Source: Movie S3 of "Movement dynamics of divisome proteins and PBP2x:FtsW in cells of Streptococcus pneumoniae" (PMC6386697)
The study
The authors use live fluorescence microscopy to follow cell division and cell wall synthesis proteins in the ovoid bacterium Streptococcus pneumoniae, including FtsZ, a tubulin homolog that forms filaments and bundles at the division site.

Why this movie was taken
In cells lying flat, filaments in the densely packed mature septal ring could not be measured reliably. Here, live cells of strain IU9985 (unencapsulated D39 background, FtsZ-sfGFP, no drug treatment mentioned) stand upright in microholes in an agarose pad, so the division plane lies in the imaging plane and the mature septal ring is seen face-on. Imaging is wide-field. The only marker is FtsZ-sfGFP, shown in false colour, apparently from dark purple (low) to yellow (high). There are four panels, unlabelled, apparently four different cells of the same strain. Frames are 2.59 s apart for about 3 min; the printed clock runs from 2.6 to 178.7 s. Playback is 10x real speed. Scale bar 500 nm.

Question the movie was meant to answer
How is FtsZ distributed around the septal ring, and does this distribution change over time, and if so, in what way?

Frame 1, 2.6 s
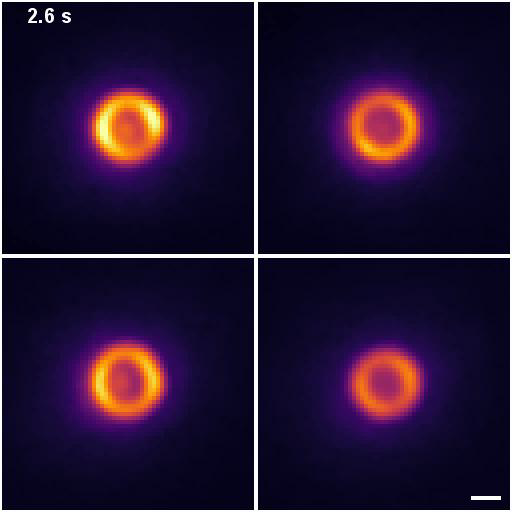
Each of these four upright pneumococci has assembled FtsZ into a closed ring under the membrane at its division site, seen here face-on. FtsZ binds GTP and polymerises into short filaments, which membrane-linked partners such as FtsA tether to the inner face of the membrane. The filaments overlap and bundle, and the ring they form organises the enzymes that build septal and peripheral wall. In other work, FtsZ filaments treadmill, adding subunits at one end and losing them at the other, so a filament patch travels although individual subunits stay put. The movie asks whether this turnover also reshapes the crowded mature ring.

At this moment the rings are continuous, roughly 0.8–0.9 µm across, and not yet visibly constricted to a small diameter. FtsZ is unevenly spread: two cells carry denser arcs on opposite sides, a third is enriched along one side and its adjoining edge, and the fourth, dimmer ring is more uniform. The dense arcs probably hold more overlapping filaments, although a slightly tilted ring could also brighten two opposite sides. Signal inside the rings is probably unassembled FtsZ plus wide-field blur, so it is not evidence of filaments there. One frame cannot show movement; if filaments are turning over, the dense arcs should shift or change strength.

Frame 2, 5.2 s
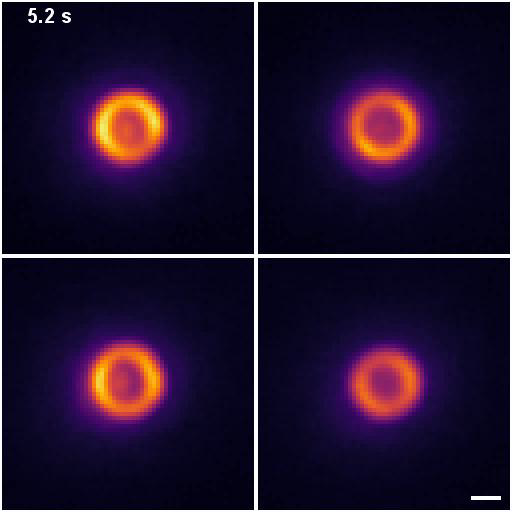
Over these 2.6 s the four cells keep their FtsZ rings essentially unchanged: each ring stays closed, keeps its diameter, and holds its denser arcs in nearly the same places. That is expected if filaments are treadmilling. In other work on this species, FtsZ and its partners travel at roughly 30 nm/s in the sparser nascent rings (PMC8687745), so a patch would advance only about 80 nm here, around 3% of the circumference and too little to tell from noise in a single step. A stable pattern this early therefore does not mean that the filaments are static.

All four rings dim together by about 5%, as bleaching would produce. Beyond that, one bright cell loses slightly more FtsZ from one of its two arcs than from the other, while in the second bright cell one arc holds its strength and so stands out a little more against its ring. Filaments may be leaving one arc and joining the other, but changes this small could be noise. Constriction, which takes minutes, would not show on this timescale.

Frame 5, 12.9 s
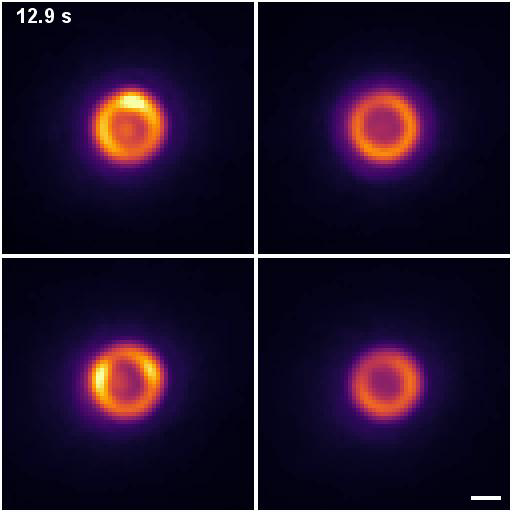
FtsZ is now visibly redistributing within at least two of the mature rings, while every ring stays closed and keeps its diameter. In the brightest ring, the denser arc on one flank weakens by 7.8 s, and FtsZ builds up about a sixth of the circumference away. That new focus strengthens over the next 5 s while creeping only about 0.1 µm further. Bleaching cannot explain a local gain, and a fixed tilt cannot explain a relocated peak, which weakens both earlier alternatives for this cell.

Most of the relocation from flank to focus, about 0.4 µm, happens within a single 2.6 s interval, which far outpaces the roughly 30 nm/s treadmilling known from other work. It is therefore probably not one patch travelling; more likely, filaments are lost from one arc while others assemble or bundle at the focus, drawing on nearby filaments or unassembled FtsZ.

In the second ring with opposite arcs, both become denser and more compact while shifting about 0.15 µm in opposite senses around the ring, at a speed treadmilling could give. The third ring evens out slightly, and the dimmest barely changes, so remodelling is local and not synchronised between cells.

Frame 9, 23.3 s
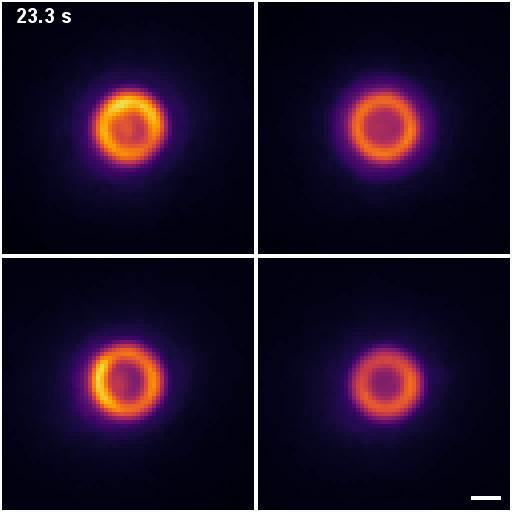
The FtsZ-rich zones are dissolving back into their rings within about 10 s, so these dense arcs are transient states of the mature ring. In the brightest cell, the focus holds until about 18 s, then weakens and broadens into an arc along the same side, its peak about 0.2 µm from where it was, while the opposite part of the ring gains FtsZ. The bundle has probably loosened, with its filaments treadmilling apart or disassembling and subunits re-forming filaments elsewhere.

In the cell with opposite arcs, one arc fades and its remnant lies roughly 0.2 µm along the ring; the other loses its peak and extends at one end. These shifts run in opposite senses around the ring, arguing against whole-cell rotation. Their rate, about 20 nm/s, fits the treadmilling known from other work, although wide-field imaging cannot resolve single filaments.

The other two rings barely change apart from slight dimming, which may be bleaching. Every ring stays closed at constant diameter, so FtsZ is redistributing without detectable constriction.

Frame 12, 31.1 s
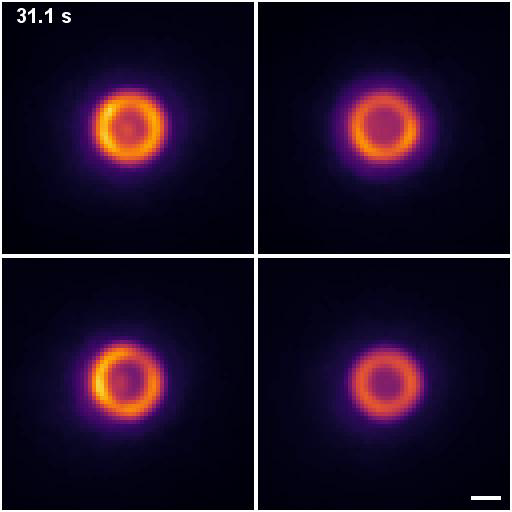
FtsZ keeps remodelling within closed rings of constant diameter, and a third cell now joins in, so the redistribution is not peculiar to the two brightest rings. In one bright cell, the dense zone moves stepwise along the ring, about 0.25–0.3 µm in 7.8 s, and leaves the arc it came from weaker. That is roughly 35 nm/s, close to the FtsZ treadmilling known from other work, so overlapping filaments may be advancing together. Staggered loss and assembly would look similar in wide field.

In the other bright cell, the one-sided arc extends at both ends to cover about half the ring, while the opposite flank, which gained FtsZ earlier, loses it again. The total probably changes little as filaments turn over and subunits re-enter elsewhere.

The third ring, nearly even at 23.3 s, gains FtsZ along about a third of its circumference and thins opposite; uniform bleaching cannot produce that. The dimmest ring stays nearly even.

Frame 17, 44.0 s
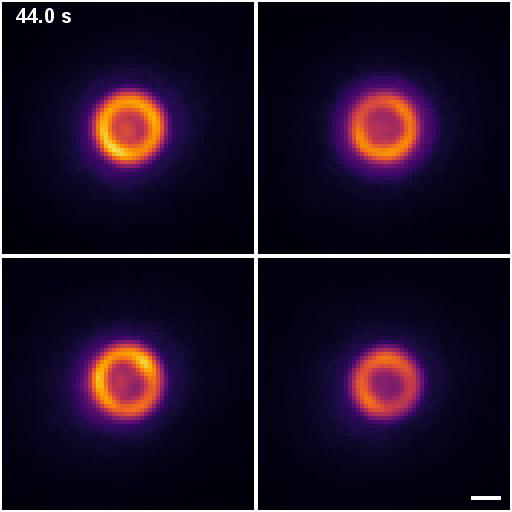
All four cells are now redistributing FtsZ around closed rings of constant diameter. The dimmest ring, nearly even until now, becomes denser in two stretches of one half and thins in the other, so the earlier evenness was a phase rather than a fixed property of that cell.

The clearest change is in the cell whose dense arc covered half its ring. That arc slowly weakens, while the thinnest stretch, roughly opposite, fills in by about 39 s and then concentrates into a compact focus by 44 s. No peak crosses from the old arc, so new filaments probably assembled or bundled there, perhaps helped by filaments treadmilling in from the arc's near end.

In the other bright cell, a broad arc with two dense ends is reduced to one: the end that had been moving fades almost in place by about 41 s, while the other shifts about 0.2 µm further along, near 20 nm/s, within the range expected of treadmilling. In the third cell, one end of the arc advances about 0.4 µm into the arc between 31 and 41 s, at 30–40 nm/s, as its other end weakens. Filaments treadmilling together could carry that end, although staggered assembly would look similar.

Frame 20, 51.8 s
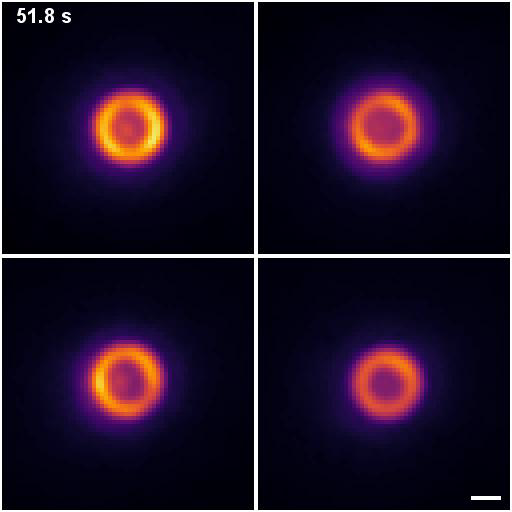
FtsZ keeps switching between local loss and local build-up inside rings of constant diameter. In the bright cell whose arc had narrowed to a single dense zone, that zone fades over about 8 s, and by 51.8 s a compact focus has formed on the far flank, about a third of the circumference away. Covering that distance would take over 100 nm/s and no peak crosses between, so filaments there probably assembled or bundled locally.

In the other bright cell, the new focus lasts only until about 47 s before weakening and spreading, while the older, opposite arc regains the highest density. FtsZ-rich states can thus recur at one place, perhaps because some filaments remained as seeds.

The dimmest ring behaves differently: one dense zone shifts about 0.3 µm along it, near 40 nm/s and compatible with treadmilling, as its second dense stretch evens out. This reverses the sense in which that zone had been drifting up to 44 s, so filaments of both orientations are probably present in the ring. The third ring fills in part of its thinner side, while its main arc thins at one end and condenses at the other.

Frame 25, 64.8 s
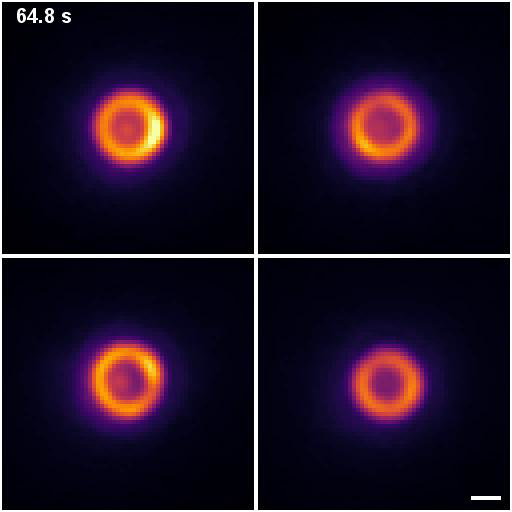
FtsZ now shows both of its behaviours side by side. In the dimmest ring, the dense zone that was already shifting keeps advancing, by roughly 0.4 µm in 13 s. It widens over its leading side at about 57–60 s and then thins behind, so the advance is not perfectly steady, but at about 30 nm/s it fits overlapping filaments treadmilling together, perhaps with some assembly ahead. Its starting arc thins, and the far side fills in.

In the brightest cell, by contrast, the dense arc strengthens almost in place while the opposite side thins, so filaments are probably assembling or bundling there faster than they are lost. In the other bright cell, the one-sided arc loosens and spreads from about 57 s, and FtsZ builds up again on the nearly opposite flank, close to where this cell's focus stood at 44 s, with no peak crossing between them. This again favours local loss and assembly. The third ring gradually gains FtsZ along one side and thins opposite.

These gains rule out bleaching alone. The rings remain closed, without detectable constriction.

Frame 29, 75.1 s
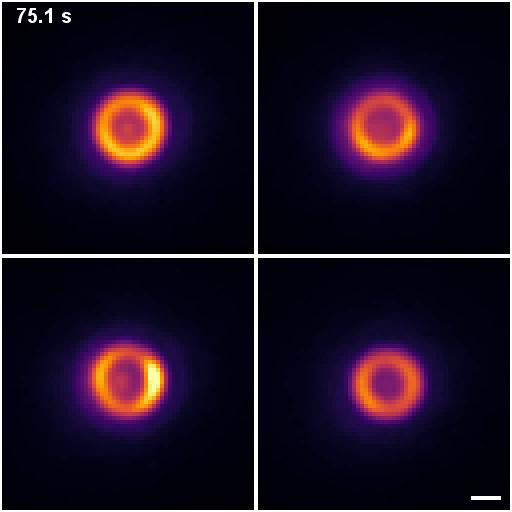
The FtsZ focus that formed by local build-up in the second bright cell is now growing and shifting, so assembly in place and directional movement can follow one another in the same patch. It becomes the densest stretch of that ring and lengthens, mainly at one end, moving its centre about 0.2 µm in 10 s while the adjoining arc behind it thins. At about 20 nm/s this is compatible with treadmilling filaments that recruit or bundle with others at the leading side, although preferential assembly there would look the same.

In the brightest cell, the dense arc holds until about 70 s, then loosens within 5 s into a nearly even ring with mild rises. One ring gains FtsZ as the other loses it, so a shared drift in focus is an unlikely cause.

The third ring keeps its dense arc and adds a second, compact focus about a third of the circumference away, which builds up in place by 72–75 s, again a sign of local assembly or bundling. In the dimmest ring the advancing zone stalls and weakens as the opposite flank gains FtsZ and becomes the denser side. All rings stay closed at constant diameter.

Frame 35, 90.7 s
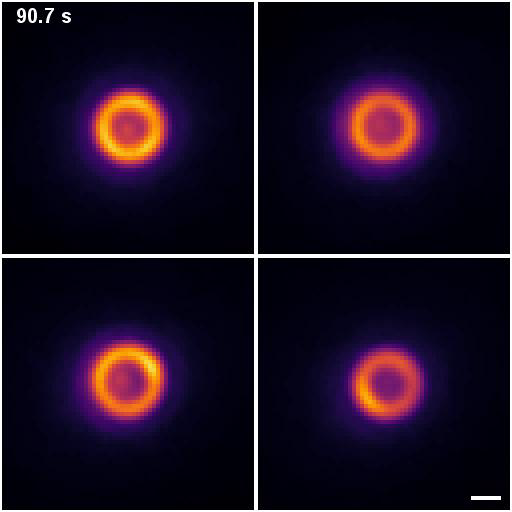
The largest FtsZ focus is now dismantled, returning its ring to a more even state. In that cell, the focus stays dense until about 80 s, then loses its peak over the next 5–8 s as the remnant shifts slightly toward one end. The other end then gains FtsZ, with a smaller focus there by 90.7 s, roughly 0.3 µm from the last remnant. The opposite-sense shifts argue against one bundle moving steadily. Filaments treadmilling in both directions could produce this, as could loss at one end with assembly at the other. The adjoining thin stretch also fills in, perhaps from released subunits.

The dimmest cell does the reverse: the flank that had begun to gain FtsZ becomes much denser from about 78 s, drifting only about 0.2 µm, as the opposite flank thins. In the third ring, the arc and the newer focus shift toward each other by about 0.15–0.2 µm up to 83 s while both weaken, and the ring then stays nearly uniform. The remaining bright ring gains a modest arc that partly evens out again. All four rings stay closed, without detectable constriction.

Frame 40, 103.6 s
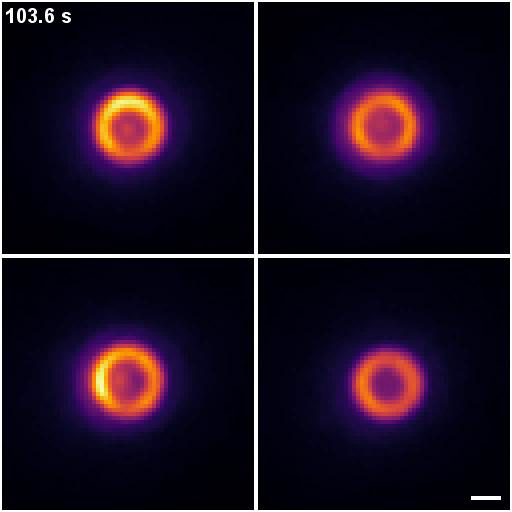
FtsZ makes a fast apparent sweep in the cell whose large focus had just been dismantled, and it probably joins two dense zones rather than carrying one. The small focus left at 90.7 s moves about 0.35 µm along the ring in 5 s, near 70 nm/s, leaving its starting flank thinner. Ahead of it, on the opposite side, a second weak zone was already gaining FtsZ. By 98.4 s the two have merged, and the merged zone then shifts a further 0.3 µm, near 40 nm/s, while becoming compact and much denser. The density peak has then crossed about 40% of the ring in 13 s, but no single filament patch need have travelled at that 90 nm/s. The last step fits treadmilling; the first exceeds the speed known from other work, so assembly ahead and loss behind probably contribute. The second zone barely moves while the first advances, which argues against rotation of the whole cell.

In the other bright cell, FtsZ instead builds a broad arc almost in place while the opposite side thins. The dimmest ring holds its arc until about 98 s; the arc then weakens quickly, and its remnant shifts about 0.2 µm along the ring by 103.6 s. The third changes only mildly. All rings stay closed, without detectable constriction.

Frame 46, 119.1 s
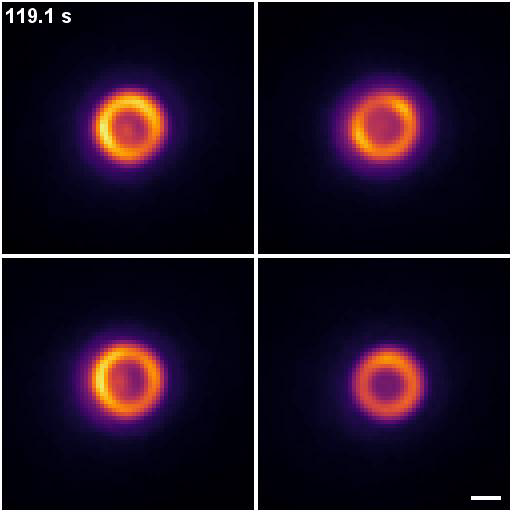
FtsZ in the dimmest ring makes the movie's longest sustained directional shift so far. The remnant of its earlier arc, already displaced by 103.6 s, passes through one neighbouring position after another and becomes denser again in its new place by 116.5–119.1 s. It covers about 0.7 µm in this interval and about 0.9 µm since 98 s, at roughly 45–50 nm/s overall. That is somewhat above the usual treadmilling speed, so overlapping filaments advancing together probably carry it, with added bundling or assembly at the leading side explaining the strengthening.

In one bright cell, a single dense arc spreads and divides into two denser stretches from about 111 s, so a bundle has probably loosened or its filaments have parted in both directions; the thin opposite side begins to fill in only at the end. The other bright ring keeps its one-sided arc throughout, slightly weaker at the end, while its opposite flank gains FtsZ until about 111–114 s and then weakens.

The third ring, only mildly uneven until about 111 s, develops two opposite foci. Local bundling could do this, but so could a brief change in cell tilt. All rings stay closed, without detectable constriction.

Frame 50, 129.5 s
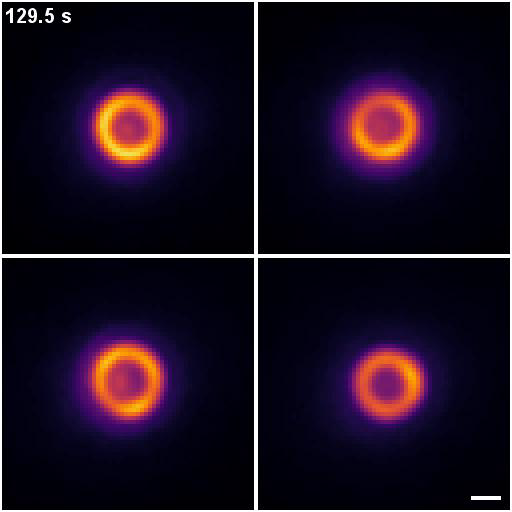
FtsZ hands over from one dense zone to another in the dimmest ring, so its long directional shift does not continue. The zone that had been advancing stops and fades, while a second zone, faint at 119.1 s on the next flank, strengthens and moves toward it, in the opposite sense around the ring. By 129.5 s this newcomer is the densest stretch, having shifted about 0.35 µm since 121.7 s. At near 50 nm/s, treadmilling filaments could carry much of this, with assembly probably adding. Opposite senses within one ring exclude whole-cell rotation and suggest filaments of both orientations.

In the third cell, one of the two opposite foci fades, and a new zone builds up between them from about 122 s, becoming densest by 129.5 s while the other focus weakens with little movement. The peaks no longer face each other, which makes a simple tilt less likely and favours local assembly or bundling.

One bright cell loses its one-sided arc over about 5 s. The arc's remnant shifts toward one end, but a compact focus appears almost opposite by 124.3 s and persists, with no peak crossing between, so local assembly or bundling is likelier there. The other bright cell merges its density into one long arc, now strongest at the end it has extended. All rings stay closed, without detectable constriction.

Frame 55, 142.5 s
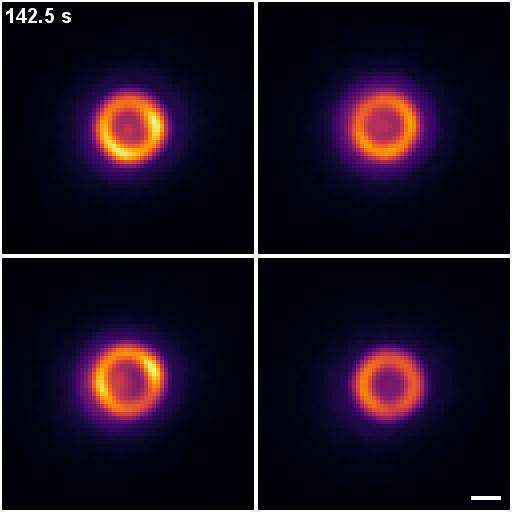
Both bright cells now build new FtsZ foci in parts of the ring that were not their densest, so local assembly or bundling remains a frequent way of remodelling the mature ring. In the cell with the long arc, a focus appears by about 137 s on the flank beyond the arc's far end and strengthens to 140–142 s. The arc stays dense, so the focus probably drew on local filaments or unassembled FtsZ rather than on the arc moving over. The two peaks are not opposite each other, so tilt is a poor explanation.

In the other bright cell, the compact focus disperses by about 135 s, leaving a nearly even ring. Two foci then emerge on roughly opposite flanks as the stretch between them thins. One could be the older arc shifted by about 0.4 µm in 10 s, near treadmilling speed; the other grows from a weak rise without a clear travelling peak. Tilt could contribute here.

The dimmest ring's dense zone keeps moving in its new sense until about 135 s, then stops and fades by about 140 s, while the flank nearly opposite gains FtsZ. The third ring also evens out, its newest zone spreading along the ring. All four stay closed, without detectable constriction.

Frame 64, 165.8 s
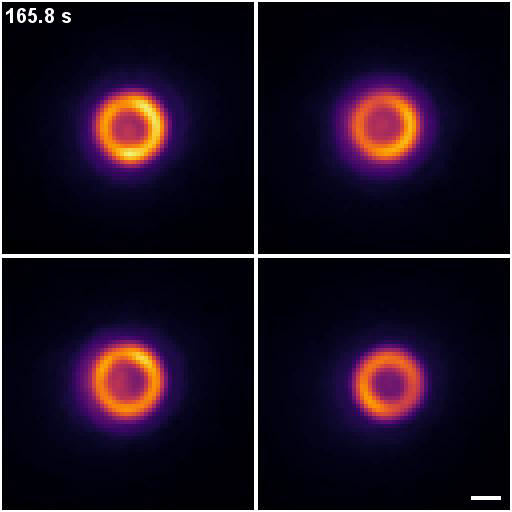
FtsZ makes another sustained directional shift in the dimmest ring, so the pause there was again temporary. A dense zone emerges along one flank by 147.6 s, then passes through neighbouring positions over about a fifth of the circumference, with the arc it leaves thinning. That is roughly 0.55 µm in 18 s, or 30 nm/s, as expected if overlapping filaments treadmill together. The strengthening partway, near 155–158 s, suggests added bundling or assembly.

In the cell with the long arc, the newer focus fades by about 150 s while the arc condenses and changes position along the ring. By 165.8 s, FtsZ has built up again near the flank where that focus had been, about 0.25 µm from its former peak, alongside the persisting older focus.

The other bright cell loses both opposite foci by 158 s, but only one re-forms, about 0.2 µm away, so tilt alone is unlikely. The third ring gains a one-sided arc from two dense stretches, which shift toward each other by about 0.15 µm each as they join. All rings stay closed, without detectable constriction.

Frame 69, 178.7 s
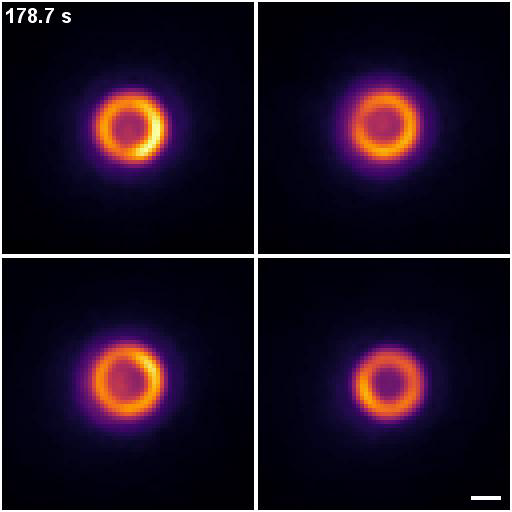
FtsZ in the cell with the long arc gathers from two dense zones into one. The arc's peak and the separate focus shift toward each other, by roughly 0.25 and 0.4 µm in 13 s, and by 178.7 s form one strong arc as the outer stretches they occupied thin. At 20–30 nm/s, this is compatible with filaments treadmilling in both directions and bundling where they meet, although local assembly between the peaks could add to it. In another bacterium, treadmilling FtsZ filaments that collide in young rings often aggregate and stall (PMC8079713). The opposite senses rule out simple whole-cell rotation.

The dimmest ring's dense zone reverses and shifts about 0.2 µm back along the ring, near 20 nm/s. The other bright cell's focus also shifts about 0.2 µm and keeps its strength, while the third ring keeps a one-sided arc, slightly weaker and extended at one end.

Across three minutes, FtsZ therefore stays unevenly distributed and keeps redistributing by directional shifts and local build-up and loss. All rings remain closed, without detectable constriction, so this remodelling needs no ring breakdown.

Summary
Pneumococcal cells divide by assembling FtsZ, a GTP-binding tubulin homolog, into membrane-tethered filaments that overlap in a ring and organise septal and peripheral wall synthesis. In other work on this species, these filaments treadmill at about 30 nm/s in nascent rings, but septal rings were too dense to follow lying flat (PMC8687745). Here, four mature rings stay closed at roughly 0.8–0.9 µm across for three minutes, while FtsZ inside them keeps redistributing.

Dense arcs, probably overlapping or bundled filaments, typically last 5–15 s at one place, and a few up to about 40 s. Some shift through neighbouring positions: in the dimmest ring, about 0.9 µm at 45 nm/s from 98 to 119 s, and about 0.55 µm at 30 nm/s, in the opposite sense, from 147.6 to 165.8 s. Others appear with no peak crossing from the older arc, as at 44.0, 51.8 and 75.1 s, so local assembly or bundling is more likely. One large focus builds up by 75.1 s and is dismantled by about 85 s. Between 165.8 and 178.7 s, two dense zones in one ring converge into one arc. The cells are not synchronised, and no constriction is detectable.

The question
FtsZ is unevenly distributed around the mature ring, and its distribution changes over seconds, by directional shifts and by local gain and loss. The movie answers this part clearly: compare the opposite arcs at 2.6 s, the broad one-sided arc at 31.1 s, the strong focus at 75.1 s, the divided arc at 119.1 s and the merged arc at 178.7 s. Shifts run both ways around the ring, sometimes at once in the same ring. Local gains rule out bleaching alone, and opposite-sense shifts rule out simple rotation.

How the changes arise is answered only partly. Several shifts match treadmilling speed (44.0–64.8, 98–119 and 147.6–165.8 s), but wide-field imaging cannot resolve single filaments or separate treadmilling from staggered assembly and loss. A focus that seems to build up in place could also be two patches, moving in opposite senses, that overlap for a moment.

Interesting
First, the density peak of one ring crosses about 40% of the circumference between 90.7 and 103.6 s, at 90 nm/s. This looks like one fast patch, but a second zone was already gaining FtsZ ahead of it, so a merger of two zones, followed by a slower shift, is more likely. I am fairly sure of the two zones, less sure of the cause of the fast first step, about 70 nm/s. Faster imaging with a GTPase-impaired FtsZ would test it.

Second, dense zones meet. Two converge in one ring from 165.8 to 178.7 s, and smaller convergences occur in the third ring near 80 and 163 s. In the dimmest ring, one zone fades near 120–130 s as another approaches it. Filaments of opposite orientation may collide and bundle, as seen in young rings of another bacterium (PMC8079713). I am fairly sure of the convergence, less of the bundling. Single-molecule or TIRF imaging of sparsely labelled FtsZ, with bundling regulators such as ZapA depleted, could test it.

Third, dense zones recur on the same flanks in some rings: one bright cell builds a focus on one flank at 44 s and again at 62 s, and its opposite flank is enriched repeatedly. Remaining filaments could seed reassembly, but fixed tilt or chance could also favour those places, so my confidence is low. Recurrence could be compared with randomised patterns over longer movies, and with FtsA or EzrA imaged alongside.

